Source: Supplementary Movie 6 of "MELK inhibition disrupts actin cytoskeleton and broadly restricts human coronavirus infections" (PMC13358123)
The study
The authors look for host protein kinases that human coronaviruses need, and test what a kinase inhibitor, OTSSP167, does to infection and to the actin cytoskeleton of cultured human cells.

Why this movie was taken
It belongs to a live-imaging set on actin filaments (F-actin) in Huh7 cells, a human cell line. This cell received only DMSO, the solvent control, with no inhibitor. F-actin was labelled with the fluorogenic probe SiR-actin and imaged by confocal microscopy (63x objective). The movie is not the raw fluorescence: it is a computer reconstruction (Arivis Vision 4D) of filaments traced in one magnified region, called inset 2. Lines are traced filaments. Colours seem to separate individual traced objects and spheres seem to mark ends and branch points, but the paper does not explain colour or sphere size. Single panel, with no clock or scale bar. Images were taken every 2 min; the methods give 3 h in total, the results text 4 h, and the exact span of this clip is not stated.

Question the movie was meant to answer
How do the number, length and arrangement of traced actin filaments behave over time in this region of a control cell?

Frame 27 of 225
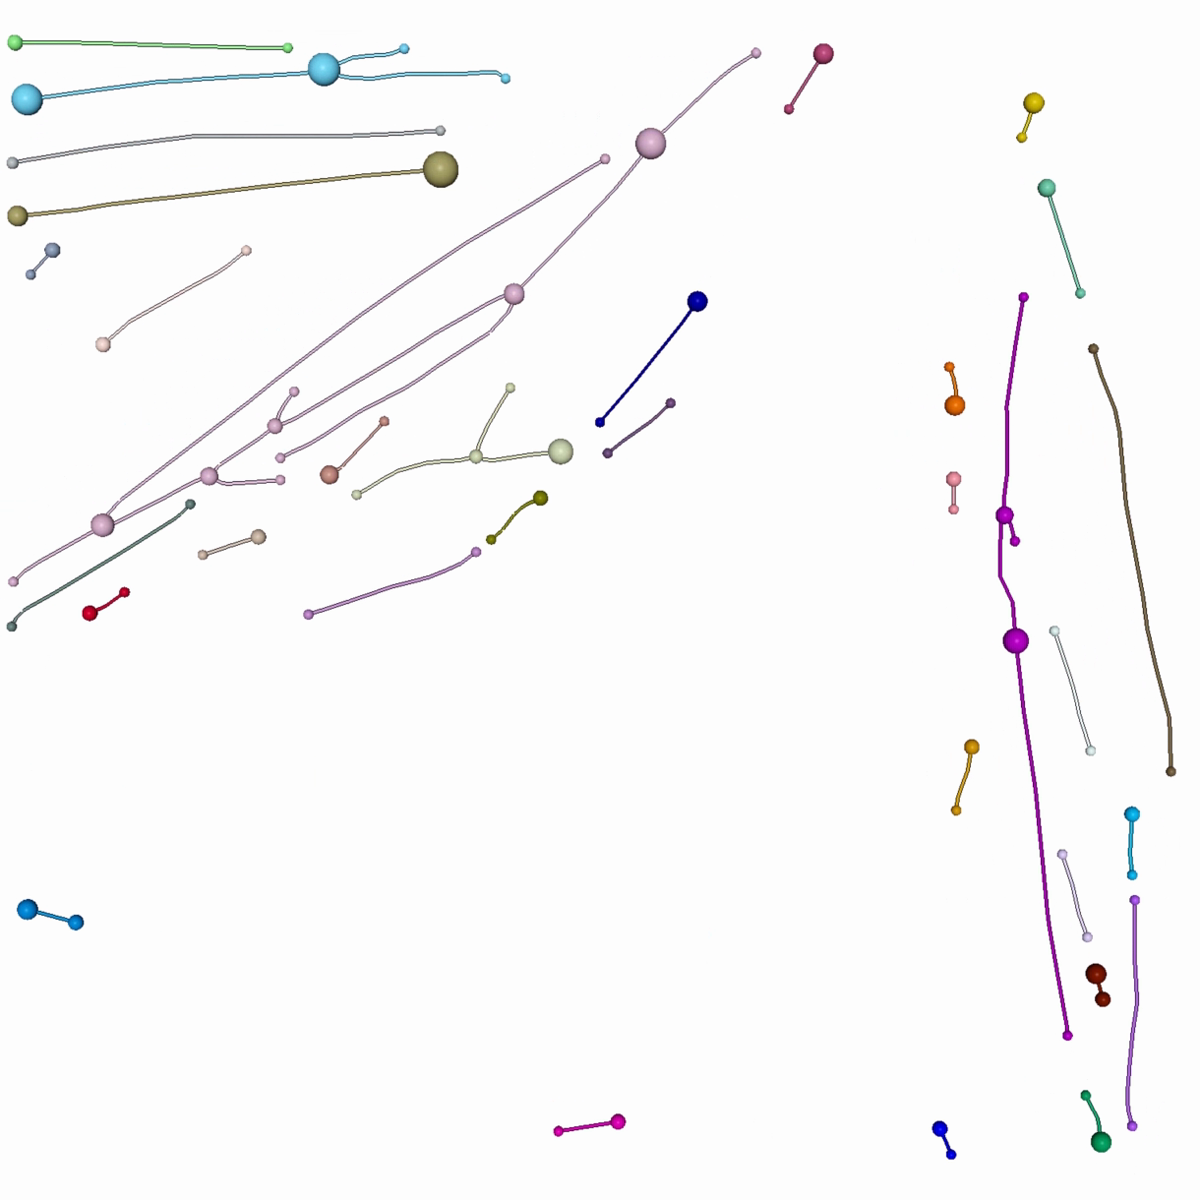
The system is the actin cytoskeleton of Huh7 cells, a human liver cancer line, in solvent alone, about 22 min into a 3 h recording. Actin monomers assemble into filaments that crosslinkers and myosin II gather into contractile bundles, while cofilin and other disassembly factors return subunits to the pool, so a bundle can persist while its contents turn over. SiR-actin reports polymerised actin, but confocal microscopy rarely resolves single filaments, so each trace is most likely a bundle. The probe derives from jasplakinolide, which stabilises filaments and can slow their dynamics (PMC12684325), so even this control is not untouched. It still sets the baseline for judging OTSSP167.

At this point the region holds about thirty traced objects, and the total traced length has doubled since the start. Fluorescence of the same region shows that two cells share it. The short stack of parallel bundles at the top ends in swollen, adhesion-like tips and belongs to the neighbouring cell. The oblique group, a large connected array with several junctions, and the steep group belong to the cell below; the steep bundles follow its free edge. Such straight alignment suggests stress fibres under tension. The sparse area between them holds faint, diffuse actin that the tracing does not catch.

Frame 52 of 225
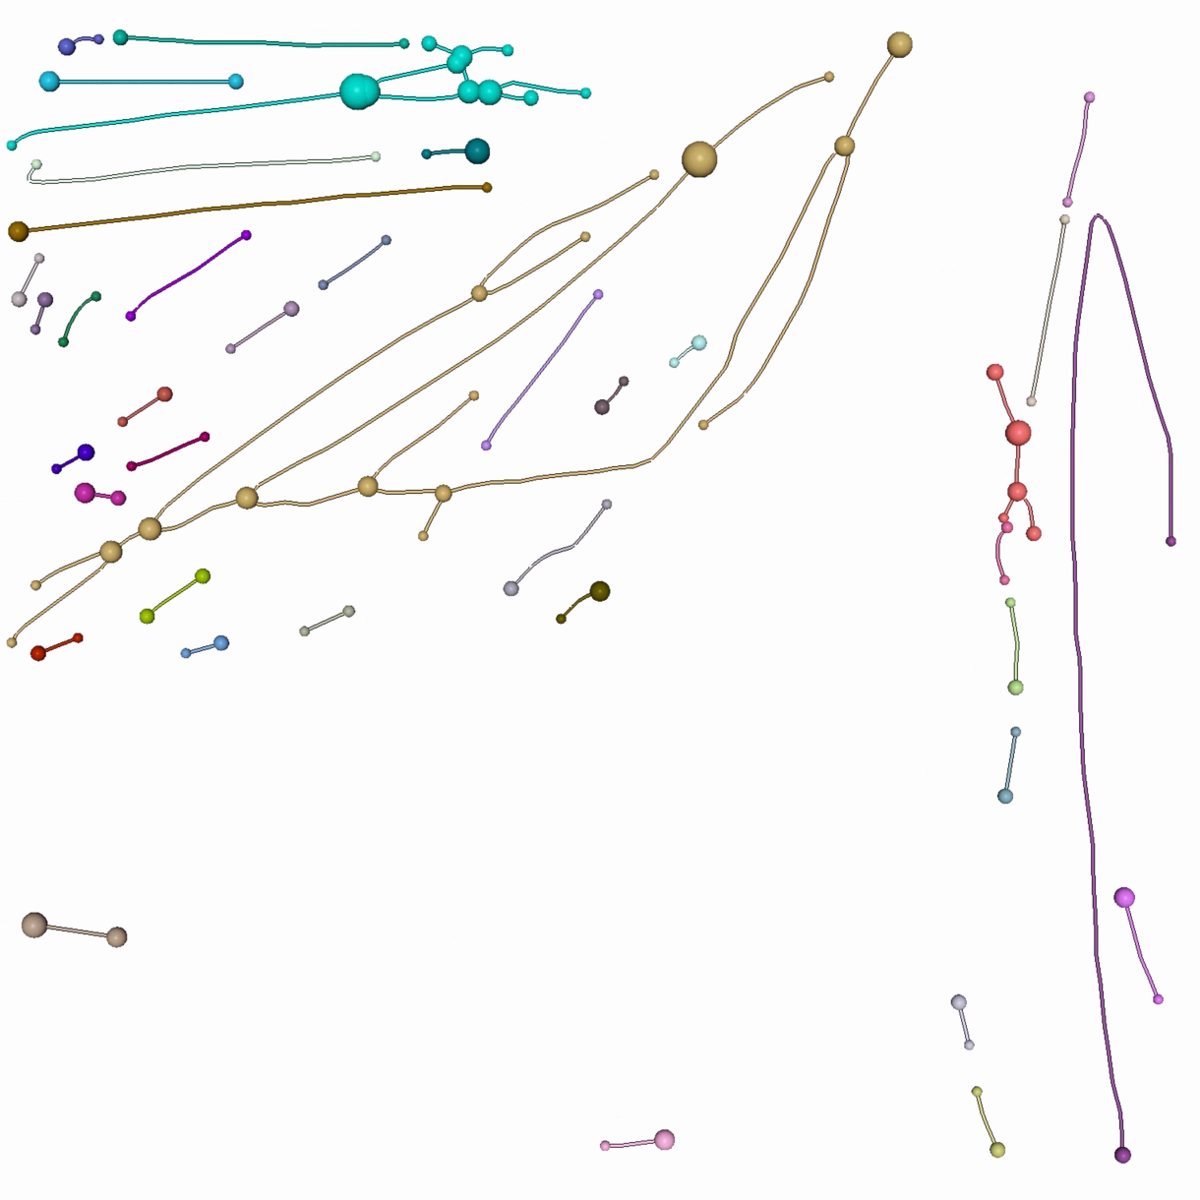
The control cell keeps its ordered bundle framework while adding F-actin to it. Over these 20 min the total traced length grows by about a quarter, and SiR-actin fluorescence in the region rises by roughly 40% while two neighbouring cells change by about a tenth, so assembly or bundling here is likelier than probe uptake alone. The oblique group gains a two-armed bundle, or fork, on the side facing the steep group; it lengthens early on, then persists. Separately, the small branched rod beside the main array links to it, loses the link and regains it more than once, and only at the end does the fork join too, making one connected object. Crosslinkers such as α-actinin could bind such neighbours, but the flicker suggests a faint link near the tracing threshold. The two long steep bundles meet at their upper ends in a hairpin that could be convergence or overlap.

Nearly all bundles shift together by about 1 µm, as neighbouring cells do, so the stage or field drifts. The outer steep bundle therefore shortens because it leaves the region, not because it depolymerises. Traced objects rise from just over thirty to nearly forty, but many are short segments that come and go.

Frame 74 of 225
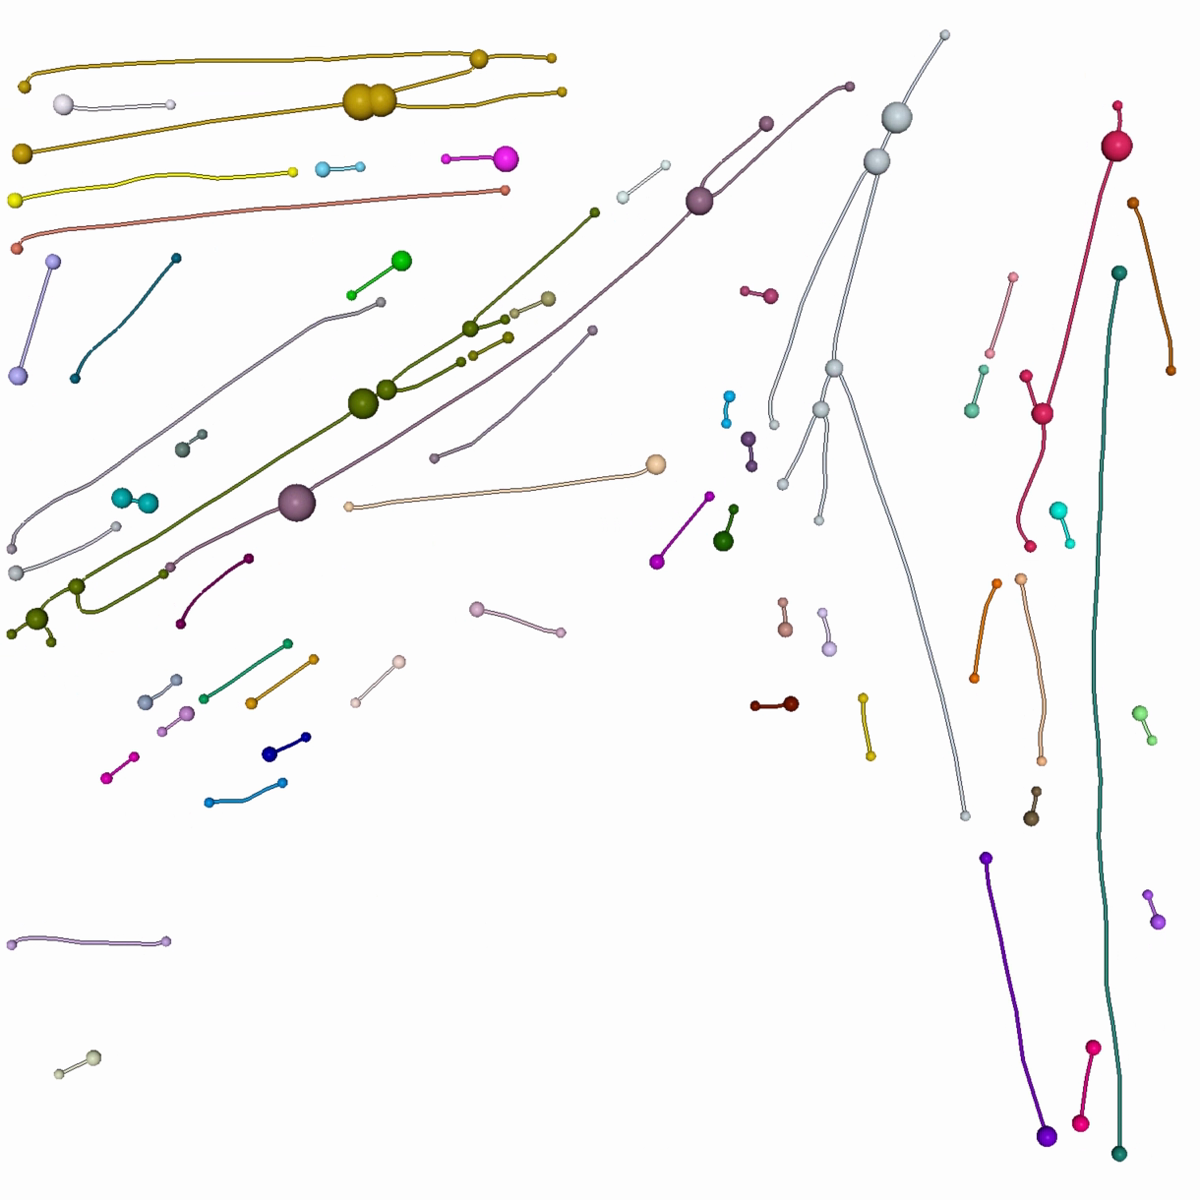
The control cell keeps its main bundles but strengthens a long one between the oblique and steep groups. The fork loses its link to the oblique network early, then sprouts extra branches. A short segment beneath it lengthens stepwise and joins it, forming an arm that now points at another lengthened bundle beside the steep group. In fluorescence a faint, continuous fibre already runs down this path while its trace is still a short piece, and it then brightens, so thickening of an existing bundle explains the stepwise growth better than end-to-end joining of separate ones.

The single connected network I described earlier was therefore short-lived. The hairpin opens and closes again, and a dim gap separates the inner bundle's upper tip from the bright end of the outer one, so the hairpin was probably traced across that gap.

Short pieces beside the long steep bundle also join into one strand, then partly separate again, as expected for signal near the tracing limit. Objects rise to just over fifty and total traced length by about a fifth, while fluorescence in the region also climbs, so the cell probably does gain bundled actin here even though the object count alone would not show it.

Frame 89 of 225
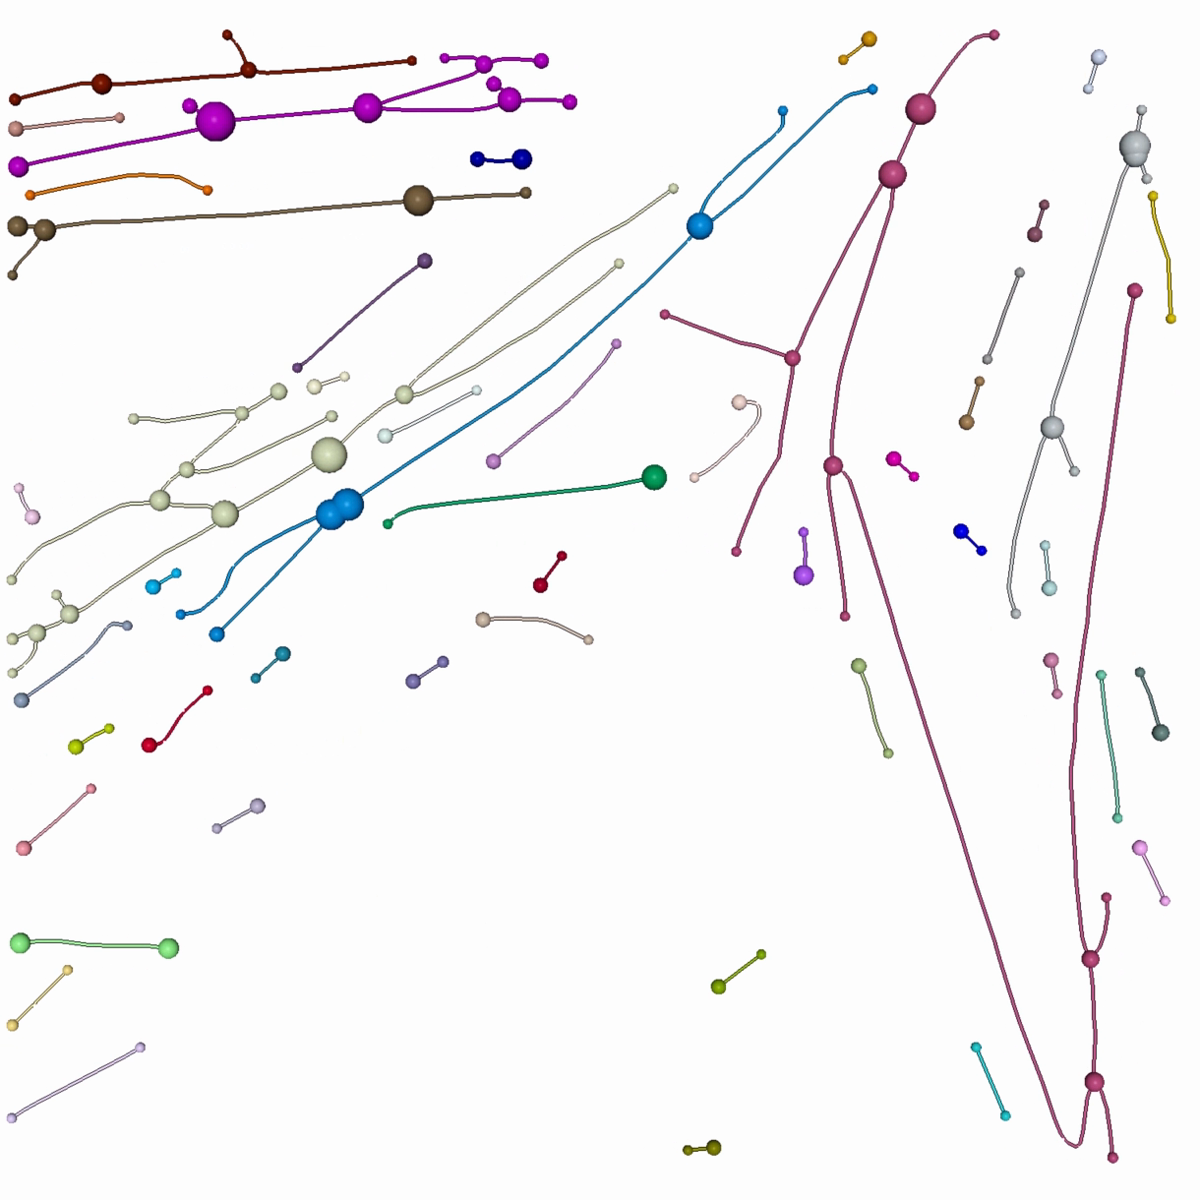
The control cell's actin is joining side to side and end to end while its framework holds. In the oblique group, a bundle running parallel to the main one gains a side link, joins it, and stays joined in a branched network. Its far half meanwhile breaks off as a separate segment. Crosslinking with myosin pulling could draw neighbours together and thin the stretch beyond, though a weak stretch dropping below the tracing threshold would look alike.

The long bundle below the fork closes its gap with the segment beneath it, is separate from the fork for about three time points, then reattaches as one continuous strand. Fluorescence shows the strand unbroken throughout, so the break lies in the tracing. Its lower end links to the outer steep bundle midway, loses that link and regains it at the end. In fluorescence the two bundles converge toward the same place at the region's lower margin, as bundles sharing an adhesion would, but whether they touch there is unresolved.

The neighbouring cell's uppermost bundle separates, and other links flicker. Objects fall to just under fifty, partly because merging reduces the count, while total traced length still rises slightly, so this is not evidence of actin loss.

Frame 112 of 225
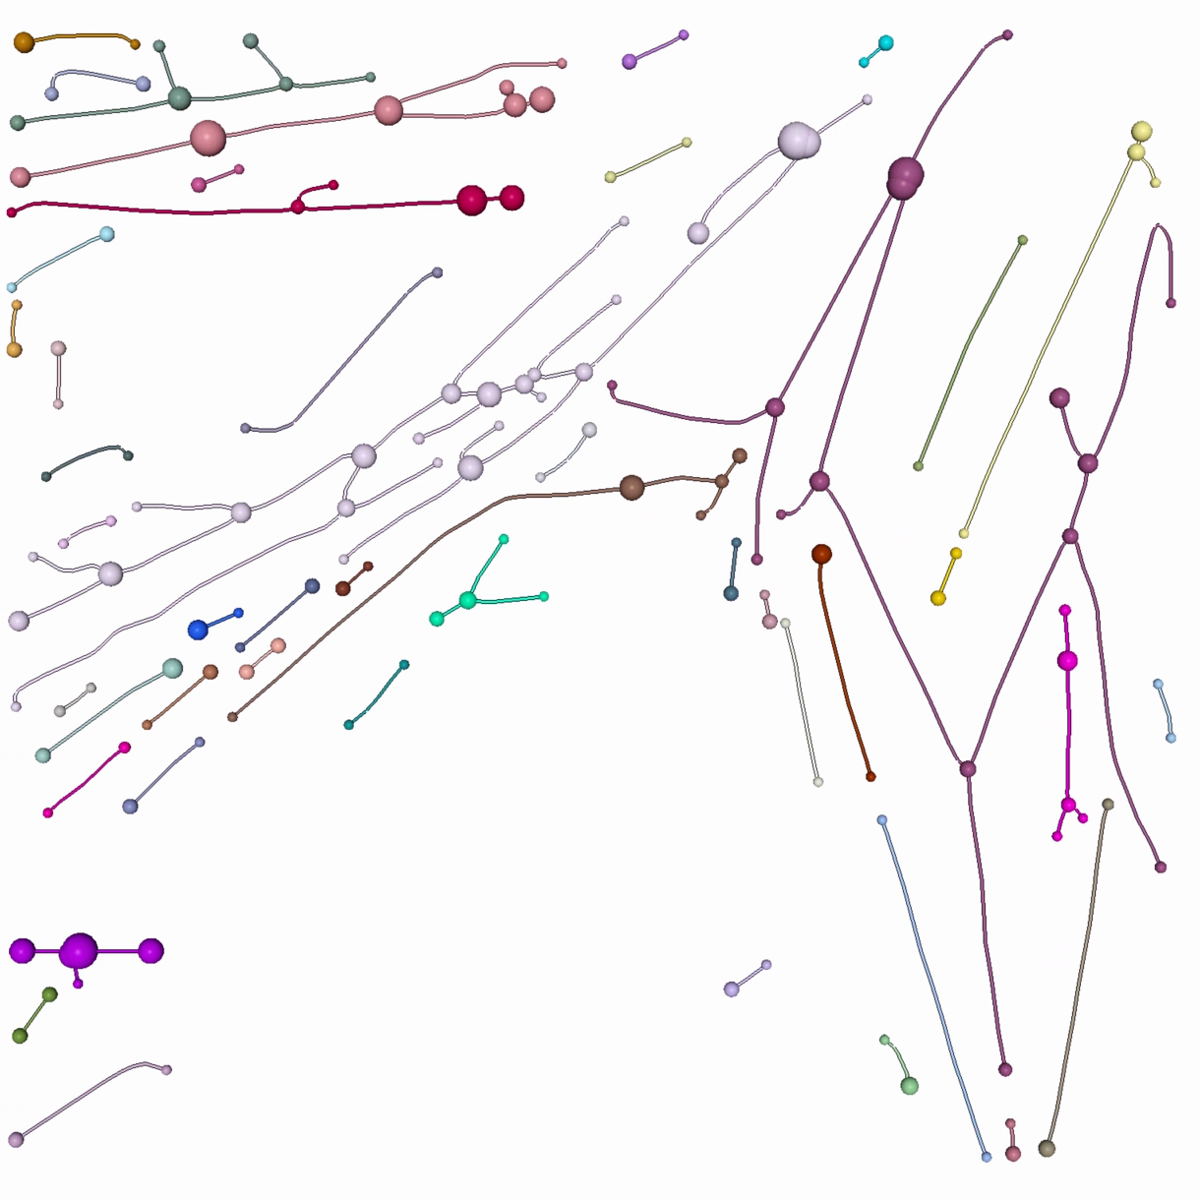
The control cell builds a transverse band that ties its oblique bundles to the fork. The tracing catches it at several time points, with gaps, but in fluorescence the band is continuous and more than doubles in brightness, so the link is a real bundle rather than a chance overlap. It resembles the transverse arcs of other cells, curved actomyosin bundles that join radial fibres anchored at the edge, flow inward and fuse (PMC4714978). Here the band too drifts toward the cell interior, at about 0.2 µm per minute.

The long bundle's link to the outer steep bundle is lost almost at once. The long bundle later breaks below the fork, and the fork gains a new arm that meets the outer steep bundle in a Y-shaped junction. Before this, the middle of the outer bundle moves steadily toward the fork, which itself shifts less. Both bundles bend sharply where they meet, as they would if pulling on each other, so this contact probably carries tension; myosin contraction could supply it.

Below the oblique group, a short bundle roughly doubles in length by extending along its neighbours, probably through end-to-end joining. Objects stay just under fifty, so connections change far more than number.

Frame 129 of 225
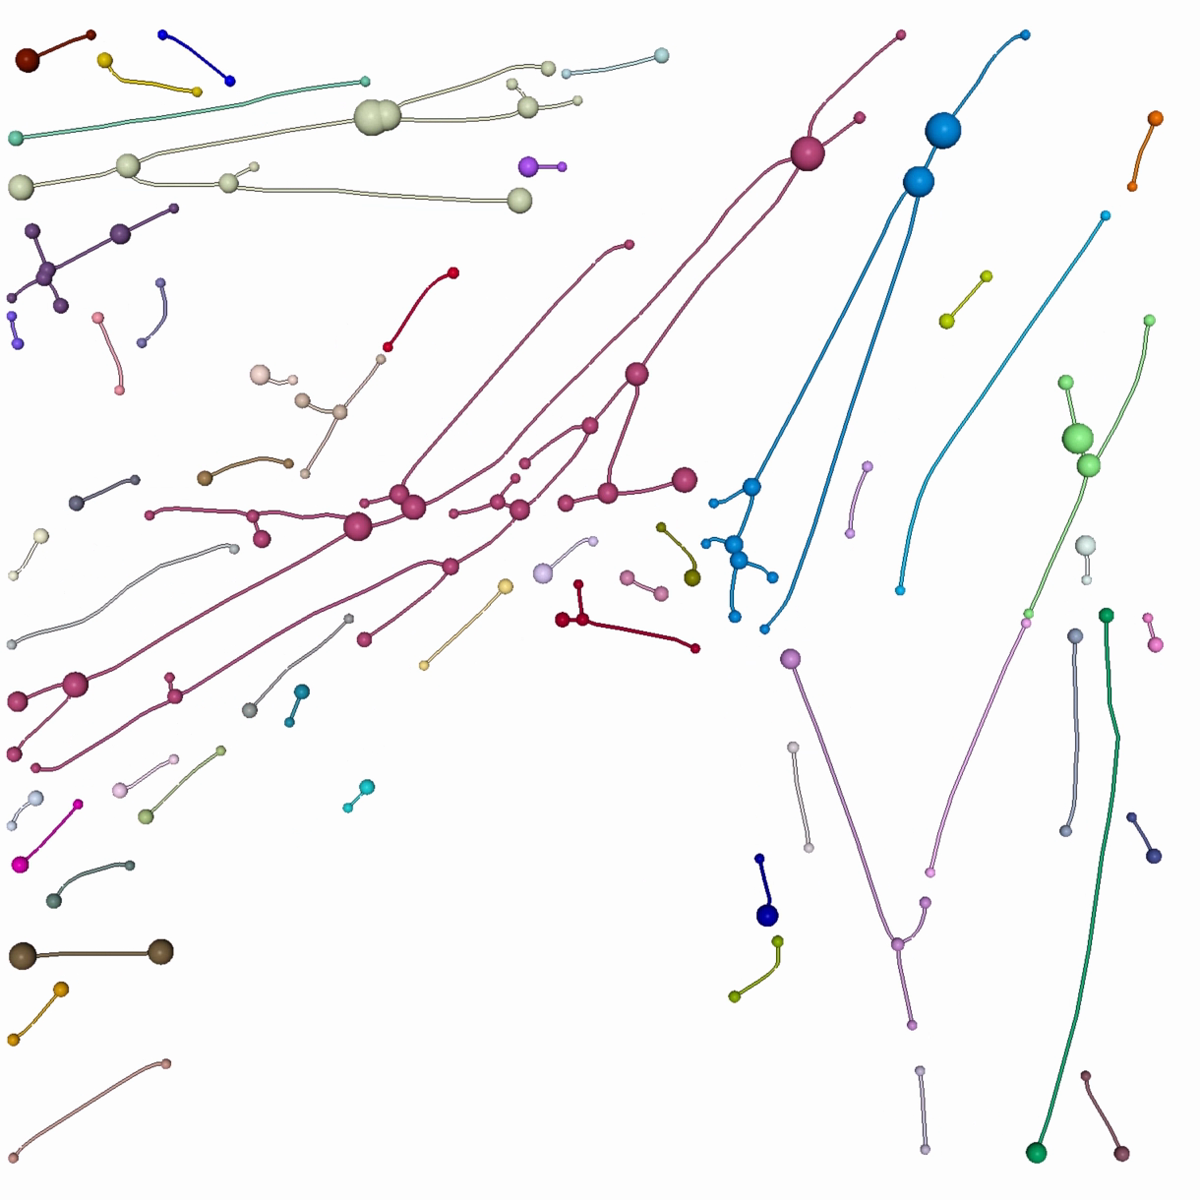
The control cell keeps its long bundles while a transverse band carries the contact zone inward, most clearly where the fork meets the oblique group. The traced links between them come and go, but fluorescence shows one bright, curved band throughout, brightest near the middle of the interval and moving toward the cell interior at about 0.2–0.3 µm per minute. Dropouts in tracing, not weak overlap, therefore explain the flicker. The speed is close to the roughly 0.25 µm per minute at which dorsal stress fibres elongate in U2OS cells (PMC4714978), so the fork's arms, which lengthen toward the band, may be such radial fibres.

The Y-junction on the outer steep bundle slides steadily along toward the base, its two arms growing as the shared stem shortens, and its trace then opens. The outer bundle's upper junction hardly moves while the opposite arm shifts away. The sharp bend travels with the junction, so unzipping under tension fits better than two fibres sliding freely across each other. The fork loses this arm, regains it briefly and loses it again.

The outer bundle's other branch detaches early, joins the bundle below end to end, and stays joined. In the oblique group, short pieces finally form a long parallel strand. Objects rise to about fifty as traces split.

